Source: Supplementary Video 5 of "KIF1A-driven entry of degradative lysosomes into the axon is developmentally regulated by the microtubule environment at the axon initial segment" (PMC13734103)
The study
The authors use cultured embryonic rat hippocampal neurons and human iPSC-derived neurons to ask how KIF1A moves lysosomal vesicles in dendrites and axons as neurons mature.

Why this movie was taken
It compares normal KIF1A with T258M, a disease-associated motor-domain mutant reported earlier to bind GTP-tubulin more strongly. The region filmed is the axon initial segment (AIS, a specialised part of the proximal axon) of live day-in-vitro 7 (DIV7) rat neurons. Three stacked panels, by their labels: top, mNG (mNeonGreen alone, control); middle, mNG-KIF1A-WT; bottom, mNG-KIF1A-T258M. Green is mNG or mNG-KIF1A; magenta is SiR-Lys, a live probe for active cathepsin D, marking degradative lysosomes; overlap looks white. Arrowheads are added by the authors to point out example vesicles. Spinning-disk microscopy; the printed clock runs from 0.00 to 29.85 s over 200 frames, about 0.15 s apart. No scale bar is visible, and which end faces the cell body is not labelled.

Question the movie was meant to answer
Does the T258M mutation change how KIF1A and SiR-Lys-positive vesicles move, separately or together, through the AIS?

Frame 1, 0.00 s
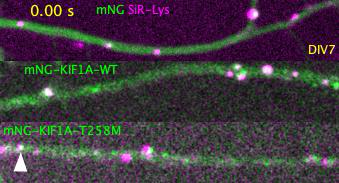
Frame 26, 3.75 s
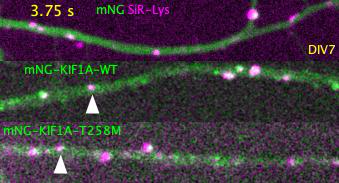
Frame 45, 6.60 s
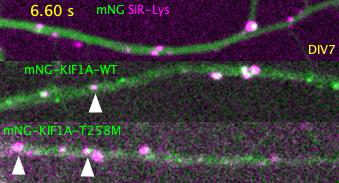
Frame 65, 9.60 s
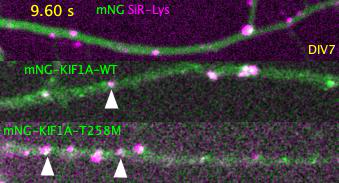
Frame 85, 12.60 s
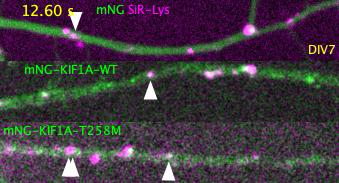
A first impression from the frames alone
Wild-type KIF1A carriers form fast and slow classes; the fast class is not seen with T258M. Seen: many wild-type KIF1A spots without clear SiR-Lys run outward about twice as fast as the arrowed wild-type lysosome or more. T258M carriers, with or without SiR-Lys, advance at one similar slow pace. The arrowed wild-type and T258M vesicles nonetheless cross the field at almost the same average rate. A large T258M-axon lysosome runs inward quickly near 27 s, so that axon can support fast movement. Inference: the mutation may cap intrinsic motor speed, which would show on light cargo but be masked on lysosomes already limited by drag or opposing motors. If so, a lysosome-only measurement would underestimate the defect. The noisier T258M panel could also hide small, dim, fast spots.

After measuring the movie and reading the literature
Mutant KIF1A carriers all move at slow speed
In the one mutant axon filmed, carriers bearing disease-mutant KIF1A (T258M) all leave the cell body at one slow pace, with none of the fast runs that normal KIF1A carriers show, and the source paper already reports the lower average speed.

KIF1A is a fast axonal motor, and T258M is a disease mutation in its motor domain. The first reader saw fast and slow wild-type carriers, no fast ones with T258M, and suggested a speed cap that lysosomes hide.

What cannot be tested here comes first. T258M appears in one axon of one movie, so neither replication of its speed distribution nor the cause of slowing can be examined.

The missing fast runs are real in that axon. Kymographs gave 22 of 44 outward wild-type segments at or above 3.5 px/frame and 0 of 46 for T258M; one weak T258M candidate appears only at the loosest threshold. Noise does not explain this: wild-type data degraded beyond the mutant's noise kept fast segments, and 24 of 24 artificial fast spots were recovered, although these were long and straight. Spot width and grain give no sign of different magnification, and a large lysosome runs inward in the same axon at about 3.1 px/frame. Fast runs occur in 5 of 5 other KIF1A axons, two of them with AIS proteins depleted.

Two discrete wild-type classes are not supported. Speeds spread continuously. SiR-Lys-rich carriers were slower in this movie (median 2.5 versus 3.75), but this reached significance in only 1 of 5 other axons and ran the other way in Video 2. T258M carriers were slow with or without SiR-Lys.

The masking idea is not supported, though weakly tested. The arrowed vesicles do average 1.54 and 1.72 px/frame, as the reader saw, but the wild-type one is nearly stationary a fifth of the time, and another wild-type lysosome averages 3.3. Red-channel segments at or above 3.5 numbered 0 of 56 with T258M, 16 of 52 wild type and 59 of 111 mNG; the latter two are inflated by duplicates, and no red spike-in was run. Green segments in the mNG axon suggest some red leakage into green, so not every SiR-positive segment need carry motor.

The source paper already reports the core result: mean T258M velocity is lower over 17-22 neurons per condition, measured from KIF1A tracks, not lysosomes alone. So the feared underestimate does not apply. Its main-figure images could not be opened. The nearest other papers report poor peripheral accumulation of T258M and slowing by other KIF1A mutations.

What remains is small: in one axon, the fast tail is lost regardless of lysosome content. Splitting the authors' kymographs by SiR-Lys would settle it.

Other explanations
1. Noise hides fast mutant spots: unlikely (about 5%) for spots as bright as WT ones (24 of 24 spike-ins recovered; 8-9 WT fast segments survive at 1.5x mutant axon noise). Dim or brief fast spots are not excluded.
2. Different magnification or frame rate of the T258M panel: about 3%. Similar widths and grain, fast inward lysosome in the same axon, one stated acquisition rate for dual-channel movies. No scale bar to settle it.
3. One slow or unhealthy axon: about 10% as a contributor; the inward run argues against it and the multi-neuron mean agrees.
4. Cargo mix: T258M carries more SiR-Lys and WT SiR-positive carriers are slower, which would lower the mean. Not sufficient: 14 of 14 SiR-negative T258M segments are <=2.5, though red noise makes that sorting imperfect.
5. Drag or opposing motors mask the defect on lysosomes: not supported for the population, but the one arrowed WT lysosome does look no faster than the arrowed mutant, as the first reader said.

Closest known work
Nearest: PMC13734103 (source, opened): same experiment, lower mean T258M velocity. Left over: absence of a fast tail with and without SiR-Lys, in one axon.
PMC5624960 (opened): T258M motor domain reaches neurite ends in 44% vs 95% of cells, dominant negative; no cargo speeds in the passages read.
PMC12109325 (opened): R216, R254, R307 mutants slowed or immobile; WT about 2.3 um/s; WT/mutant heterodimers about 40% slower; T258M not found in the passages.
PMC12871302 (opened): P305L slightly slows synaptic vesicle precursors in human neurons; different mutant and cargo.
PMC5132087 (opened): BACE1 moves with KIF1A, average 1.4, maximum 2.45 um/s; cargo types differ in speed; no T258M in the passages read.
The in vitro T258M study (ref. 57) was not opened.

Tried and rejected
Noise matching, spike-ins, looser thresholds (one weak T258M candidate at 5.0), shorter windows, arrowhead masking, magnification proxies and frozen frames do not explain the missing fast runs. Discrete WT classes: rejected for a broad spread. A detector-free lagged correlation gave a clear T258M peak near 1.5-2 px/frame but only a weak WT peak near 3 with side-lobes, so it did not independently confirm the WT fast runs. Red-channel segment counts are inflated by duplicates and are not track numbers. Cargo dependence of WT speed failed to repeat in 4 of 5 other axons at p<0.05.

